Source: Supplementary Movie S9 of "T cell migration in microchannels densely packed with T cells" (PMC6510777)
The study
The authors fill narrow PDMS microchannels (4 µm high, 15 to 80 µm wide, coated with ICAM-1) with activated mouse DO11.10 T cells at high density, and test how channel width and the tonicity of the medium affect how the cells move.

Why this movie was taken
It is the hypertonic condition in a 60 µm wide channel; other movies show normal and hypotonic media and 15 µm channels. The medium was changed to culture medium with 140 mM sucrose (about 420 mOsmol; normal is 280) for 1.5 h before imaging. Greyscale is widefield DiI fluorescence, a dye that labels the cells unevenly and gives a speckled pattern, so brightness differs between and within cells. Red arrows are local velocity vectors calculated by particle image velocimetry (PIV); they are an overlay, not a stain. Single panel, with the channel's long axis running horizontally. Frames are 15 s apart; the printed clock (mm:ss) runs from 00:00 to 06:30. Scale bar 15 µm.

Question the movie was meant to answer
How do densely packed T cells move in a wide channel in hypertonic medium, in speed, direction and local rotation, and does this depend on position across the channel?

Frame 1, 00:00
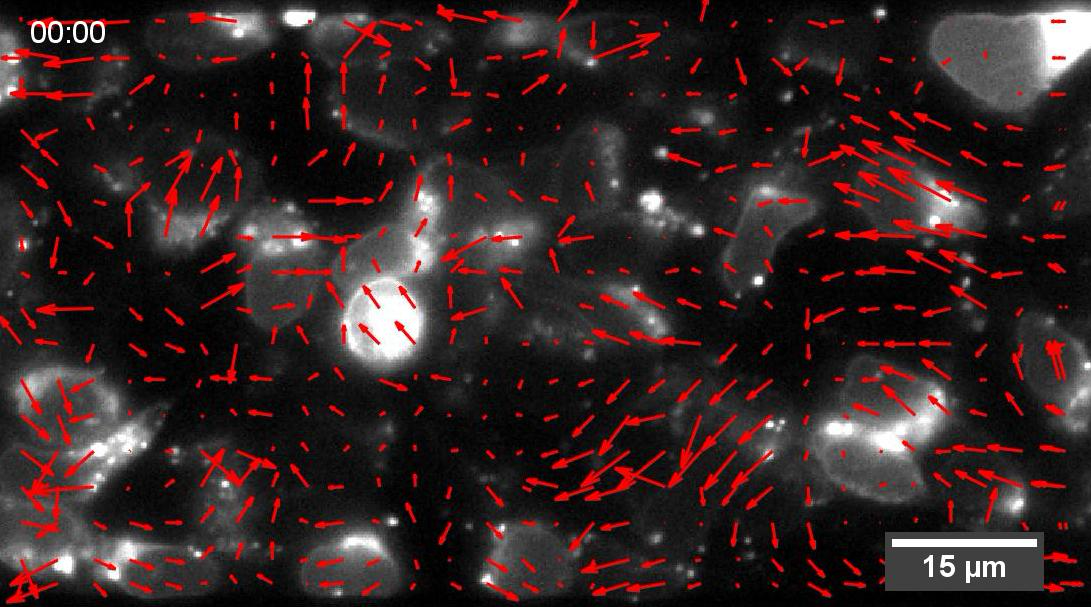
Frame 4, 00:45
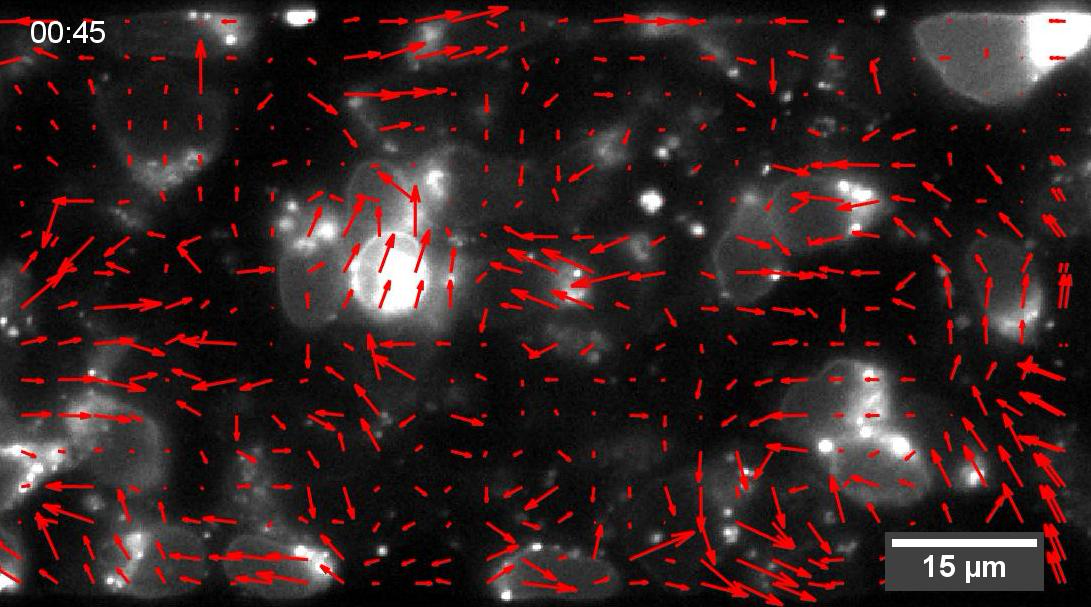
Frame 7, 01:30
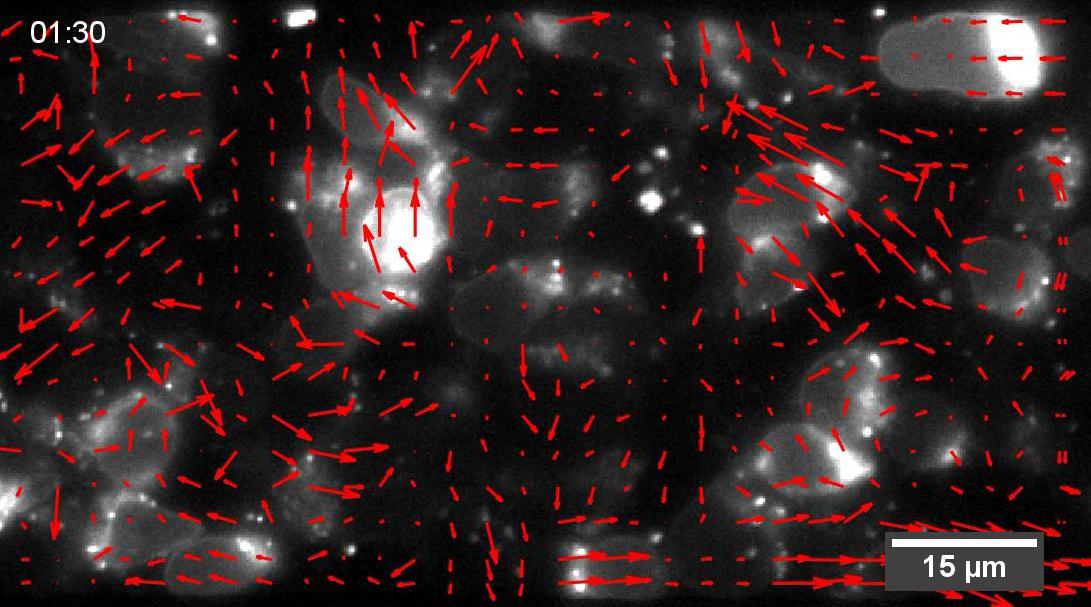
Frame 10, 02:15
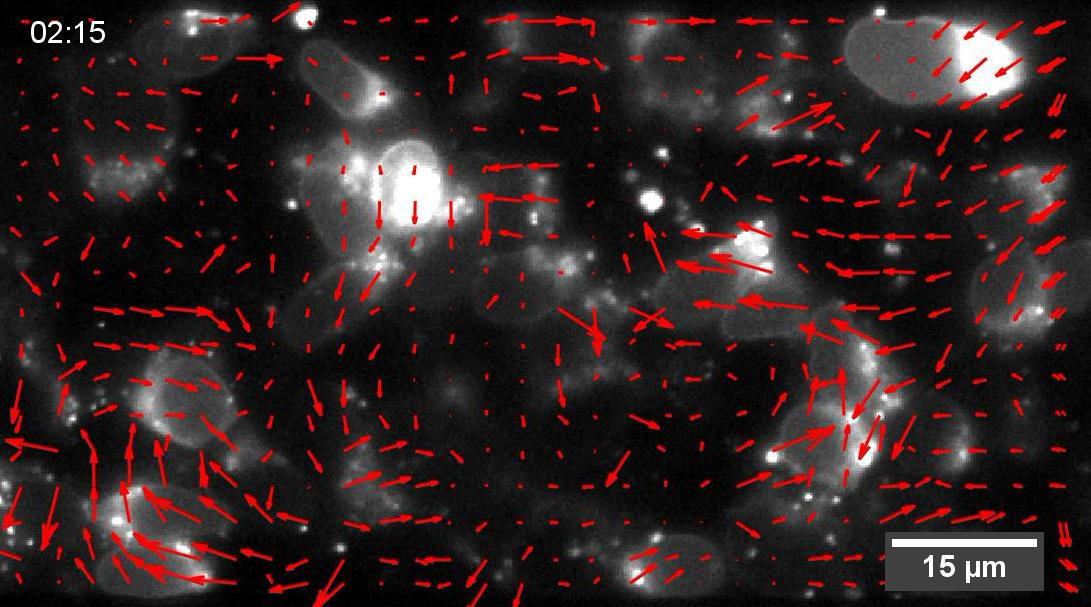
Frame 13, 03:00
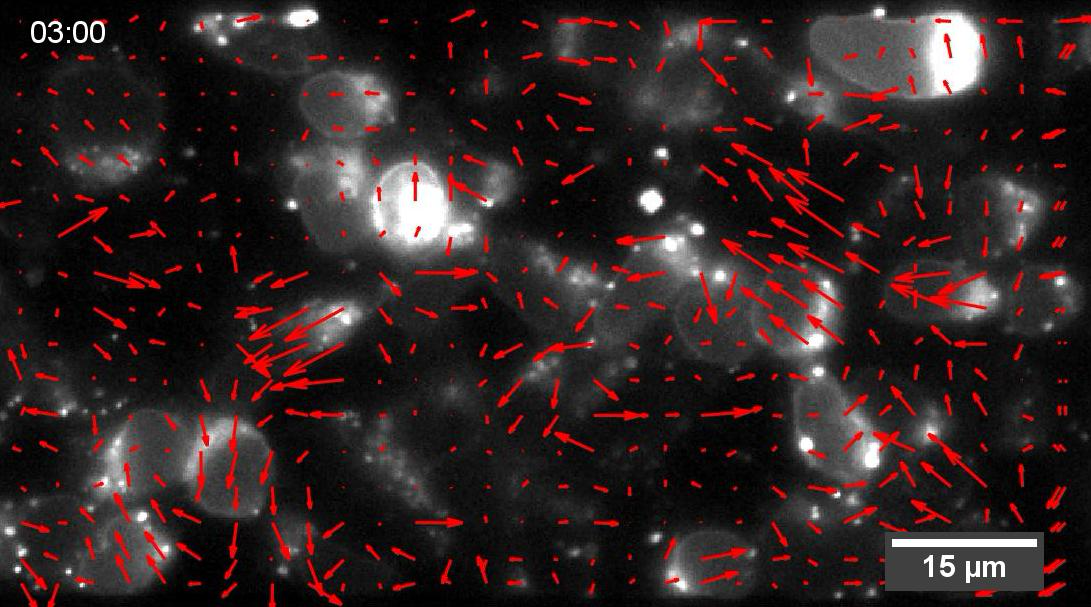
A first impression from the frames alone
A neighbour is carried cap-first with the bright cell, then reverses to cap-behind without an obvious cap relocation. Seen: from 00:00 to about 02:15 this dim cell shifts roughly 8 to 10 µm toward the upper wall beside the bright cell. Its DiI-rich cap faces the direction of travel and its smooth dim lobe trails. From about 03:00 it moves the other way more slowly, roughly 7 µm by 06:30, now with its cap behind. The cap stays on the upper-wall side of the body throughout. The notes treat the cap as the rear and do not mention this exception. Inference: the cell may keep a fixed polarity but be towed or pushed backward by its neighbours, then crawl once released. This would be passive transport of a polarised cell in a crowd. Alternatively, the cap does not report the rear in this cell.

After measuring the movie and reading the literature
One crowded T cell moves rear-first, then returns
In a channel packed with T cells, one of the 27 bright-capped cells we marked moved about 7 micrometres with its rear cap in front while neighbours pressed against it, then stalled and crept back the other way without the cap switching ends.

Limits first: this is one cell in one movie, no force or rear marker was imaged, and the one direct test of towing was not significant.

T cells crawl with a smooth front and a rear knob. In these movies DiI forms a bright speckled cap at one end and leaves the rest a dim lobe. The paper does not say what the cap is, so I tested it. I hand-marked 27 capped cells in three movies: 12 here, 6 in the isotonic wide channel, 9 in the hypertonic narrow channel. Of 91 clear moves, 80 were led by the lobe, 9 were sideways and 2 were led by the cap; both of those belong to this cell. The cap is in practice the rear, and this cell is an exception. A few smaller cap-ward drifts below 2 um exist in other cells.

The event holds up. With arrows removed, cap and lobe are one outline in all 27 frames, a kymograph shows no swap, and two fixed specks rule out drift. The cap/lobe boundary moves 6.6 um toward the upper wall, almost all between 00:45 and 01:45 at 6-7 um/min. It nearly stalls until about 04:15, then returns 4.0 um by 06:30. The upward and return phases both start later than the reader said, and the cap compacts and swings somewhat within the upper side.

What moved it is not shown. The bright cell rose about 5.5 um in the first 45 s while this cell barely moved up. Positions then track (r=0.94), as any two rising tracks would; step-by-step speeds agree weakly (r=0.43, p=0.16). A second neighbour fits the lobe timing better: a dim cell slides under it from frame 5, stays against it, and leaves at frames 12-13. A gap opens, and after more than a minute the lobe extends into it. Squeezing by neighbours, then free crawling, is my preferred inference (about 55%). An active, aborted reversal is close behind (about 35%): in neutrophil-like cells motion can flip before polarity does. Against that, one other cell here reversed with its cap moving to the new rear in about a minute.

The paper neither reports nor plots this in the text or in Figures 3, 5 and 6; the SI figures could not be displayed. Its own conclusion, minimal force propagation, argues against pushing being common. The general idea is already in print: a lymph-node perspective describes T cells pushed and shoved by the cell mass, perhaps a quarter of their speed. What is left is a single filmed example of rear-first travel with the cap side kept: a modest new case of a known kind.

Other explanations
1. Active retraction or an aborted reversal, about 35%. For: the lobe narrows and withdraws; in HL60 cells motion can flip before Cdc42 polarity, and strong responders turn back (PMC8595366); step coupling to the bright cell is weak. Against: one other cell (G, bottom wall) reversed with its bright edge moving to the new rear over about f15-f20, whereas this cap kept to the same side. One comparison cell only.
2. The cap does not mark the rear in this cell, about 7%. Against: 80 of 82 axial intervals are lobe-first in three movies. Not excluded: no rear marker.
3. Two cells, replacement, drift or speck artefact, about 3%. Against: continuous outline and kymograph, two fixed specks.

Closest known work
Nearest: PMC4865483 (opened, passages), a lymph-node perspective naming 'push and shove' from the surrounding cell mass and estimating that non-voluntary movement could be 1/4 of T cell velocity. Same: passive T cell motion in a crowd. Left as new: only a filmed single polarised T cell going rear-first and keeping its cap side.
PMC8595366 (opened, passages): HL60 cells in channels; strong rears resist reversal; motion can flip before Cdc42. Same: direction and polarity disagree. Differs: optogenetic, no crowd.
PMC13503823 (opened, passages): endo-lysosomes gather at the T cell uropod; fits internalised DiI as a rear mark but did not use DiI.
PMC3428288, PMC2808253 (openings only): T cell front and uropod rear.

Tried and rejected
Drift and cell replacement: rejected. Towing by the bright cell, step by step: not significant (all 26 steps r=0.49, p=0.011, but f14-27 r=0.36, p=0.23). Lobe-tip thresholding: failed where a neighbour abuts, so the cap/lobe boundary was used. Population score: hand-placed points by one unblinded observer, every 45 s (S9, S8) or 30 s (S2), favouring clear caps; short reversals are missed; intervals within a cell are not independent. Three points failed the cap-brighter check (S9 G f22; S8 g f10 and h f1). Sub-threshold cap-ward drift was also seen: S2 cell b, +1.8 um of 1.9 um; S9 cell E, +1.0 of 1.3. S7 not scored.

